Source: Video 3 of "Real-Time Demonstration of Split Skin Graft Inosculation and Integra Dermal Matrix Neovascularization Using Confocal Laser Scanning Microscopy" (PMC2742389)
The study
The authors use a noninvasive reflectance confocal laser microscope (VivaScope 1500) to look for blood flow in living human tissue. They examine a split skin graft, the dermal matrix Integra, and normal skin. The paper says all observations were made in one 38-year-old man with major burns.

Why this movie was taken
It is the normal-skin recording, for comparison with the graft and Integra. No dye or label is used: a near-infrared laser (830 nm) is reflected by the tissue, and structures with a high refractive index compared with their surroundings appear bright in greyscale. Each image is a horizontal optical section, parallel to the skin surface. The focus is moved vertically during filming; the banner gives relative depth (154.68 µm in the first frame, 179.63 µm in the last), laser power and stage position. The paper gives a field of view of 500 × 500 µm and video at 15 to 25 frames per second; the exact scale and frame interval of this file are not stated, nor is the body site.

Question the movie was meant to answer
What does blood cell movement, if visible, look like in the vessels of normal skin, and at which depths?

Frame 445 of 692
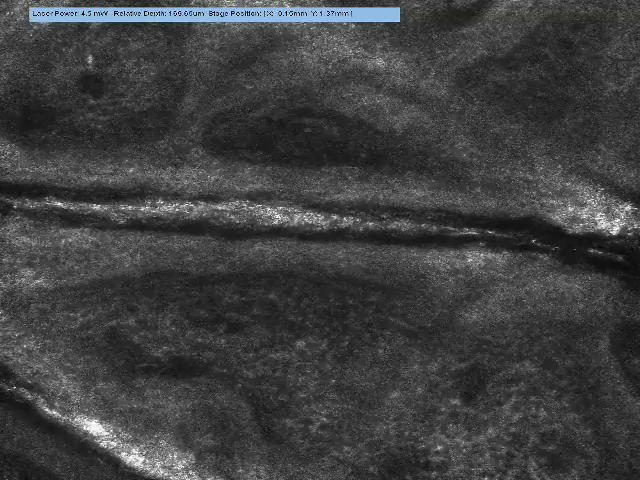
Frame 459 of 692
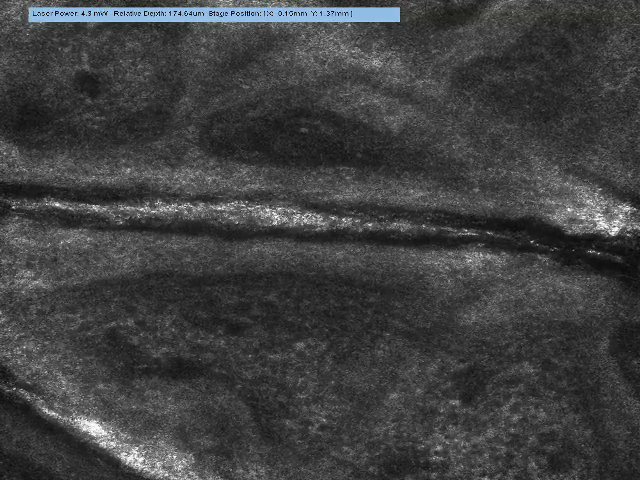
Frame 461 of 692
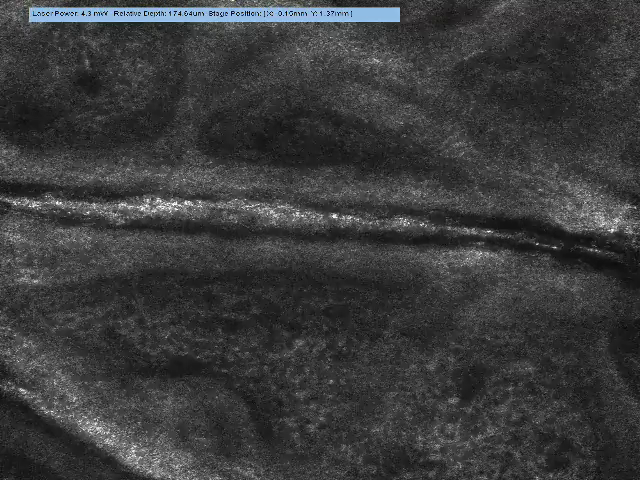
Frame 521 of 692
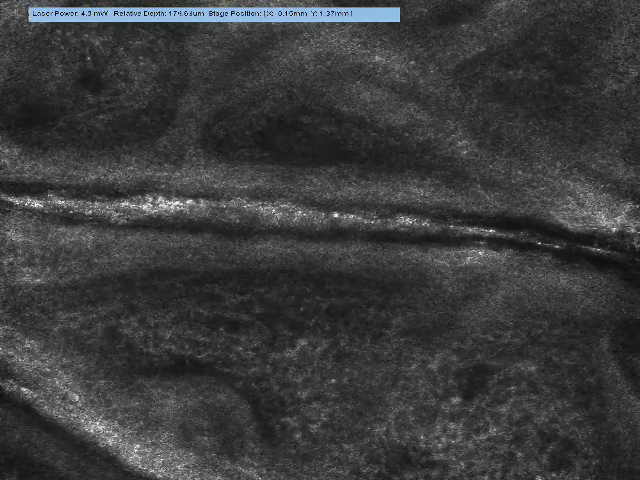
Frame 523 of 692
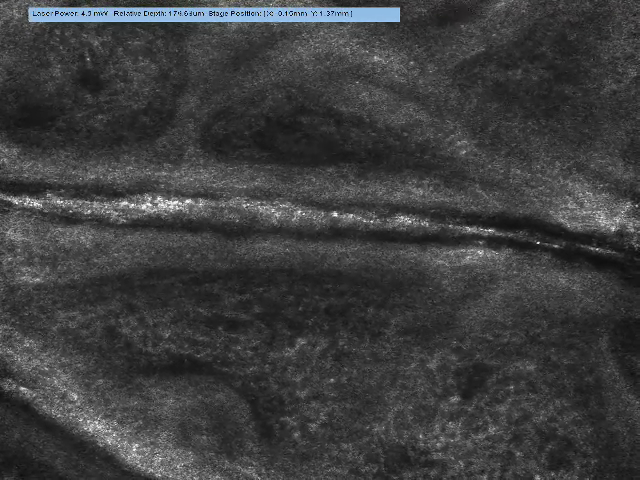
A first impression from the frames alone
One isolated line flashes and carries bright spots while the rest of the section stays fixed. Seen: in the sampled frames the streak is bright at 445, weak or absent at 454, and bright again at 474, 493, 631 and 687, while neighbouring epidermis and furrow keratin hold their brightness between focus steps. The notes record gaps between bursts, outward order, and one spot moving about 9 µm over two image intervals at 565-571. Inference: single cells passing through a very short in-plane capillary segment fit best, and a fixed reflector drifting through focus fits poorly. The vessel wall and the cell type are not shown.

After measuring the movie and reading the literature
Blood cells flicker through one skin capillary
In the deeper part of this normal-skin recording, one tiny spot beside a small dark hole flashes irregularly while the surrounding tissue stays steady, most likely because blood passes through a short piece of capillary; the paper already presents the video as single-file capillary flow, although it does not point to this spot.

The tests that would prove blood flow here, arterial occlusion and faster imaging at held focus, cannot be run on this file, and the motion test came out mostly against the first reader: only one of seven multi-image bursts clearly travels.

In skin, the finest vessels rise in loops towards the epidermis, so a section parallel to the surface cuts them crosswise or catches a short length. A blood cell then appears as a bright point that comes and goes. The reader noticed this on a short line beside a small round dark spot.

The flashing is real, at one site in one recording. After discarding repeated frames (222 distinct images in 692) and aligning the tissue, this site has the strongest transient brightening in three of three deeper holds. None of about 380 control windows matches it, and plots through epidermis and furrow stay flat.

Motion is weaker. Frames 561-571 hold a convincing outward track of 9-11 pixels; frames 465-473 shift about 6 pixels. The other five multi-image bursts mostly brighten and fade in place, and the exact counts depend on threshold. Outward bias is significant in the short hold (p = 0.003) but not in the long one (p = 0.28), where it rests on that single event. 'Outward order' is not established.

A static reflector bobbing through focus would also flash in place. Over the long hold, flashes are unrelated to a focus measure from surrounding tissue. In the short hold they are related (rho -0.61); 6.6% of control windows are as strong, and detrending weakens the link to p = 0.055. Focus may modulate brightness, but does not easily explain why only this site flashes or why one spot travelled.

Blood crossing the section in a short or tilted capillary is the best reading, about 80%. That is inference: no wall, cell type or single-cell transit is shown.

The site is isolated only in the deeper section; spots come and go in papilla-like areas at the first depth. In the graft movie one papilla site exceeds every control and a second is weaker; in Integra the channel is matched by one of 372 controls.

The paper already says the video shows slow single-file capillary flow at different depths. Flicker mapping of human skin flow and VivaScope 1500 videos of blood cells are published. This is a sound but ordinary detail of what the movie was made to show.

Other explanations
1. Fixed reflector moving in and out of focus with pulse or breathing: about 10%. For: the focus-proxy link at 465-519 and that most bursts do not travel. Against: no link in the longer hold; the short-hold link is not unusual among control windows (6.6% as strong); no other reflector flashes similarly; one spot travels.

2. Repeated-frame, compression or display artefact: under 2%. For: most file frames are duplicates and brightness steps occur at focus and end-of-file changes. Against: flashing stays in registered distinct images while controls stay flat.

3. Sweat or bubble movement if the dark spot is a duct or follicle opening: about 5%. For: round dark spot through several depths, body site unknown. Against: no coil and no content changing inside the deeper spot; weak evidence.

4. Speckle from a vibrating or changing static structure: about 3%. For: fixed position of most flashes. Against: ordered track at 561-571 and long empty gaps.

Within blood flow, red cell, white cell, train or briefly held cell cannot be separated.

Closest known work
Nearest: PMC2742389 (source, read in full): same recording, same reading (slow single-file capillary flow). Left as new: only the site-level description of one irregularly flashing point, which is detail, not a new phenomenon.

PMC11240548 (passages opened): human skin in vivo, reflectance confocal at about 15 images/s, standard deviation over 10 frames to show capillary flow; flow barely perceptible before UVB. Same principle as the flicker map; different instrument and aim.

PMC12547920 (opened): VivaScope 1500 video of leukocytes in vessels of a basal cell carcinoma. Same instrument, diseased vessels.

PMC5109028 (passages opened): third-harmonic video of single blood cells in a human dermal papilla capillary; quotes about 300 µm/s typical flow. Different contrast, far faster imaging.

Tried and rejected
Duplicate frames: removed; flashing remains. Sideways drift: registered; weak residual link to vertical shift (rho -0.28, p = 0.05) in the long hold, none in the other. Focus drift: no link in the long hold; a link in the short one that survives in 483-519 and weakens on detrending, and is matched by 6.6% of control windows. General outward transport: not supported without 559-573. Test specificity: control lines give p < 0.05 in 1 of 40 (465-519) and 2 of 40 (527-685), with one at p 0.005 or below in the latter. Burst counts across focus steps: discarded (a check replaced by 29). Regular pulse: none stable. Speed in µm/s: not claimed. Large brightness changes at the lower-left furrow in frames 5-261 were not pursued.

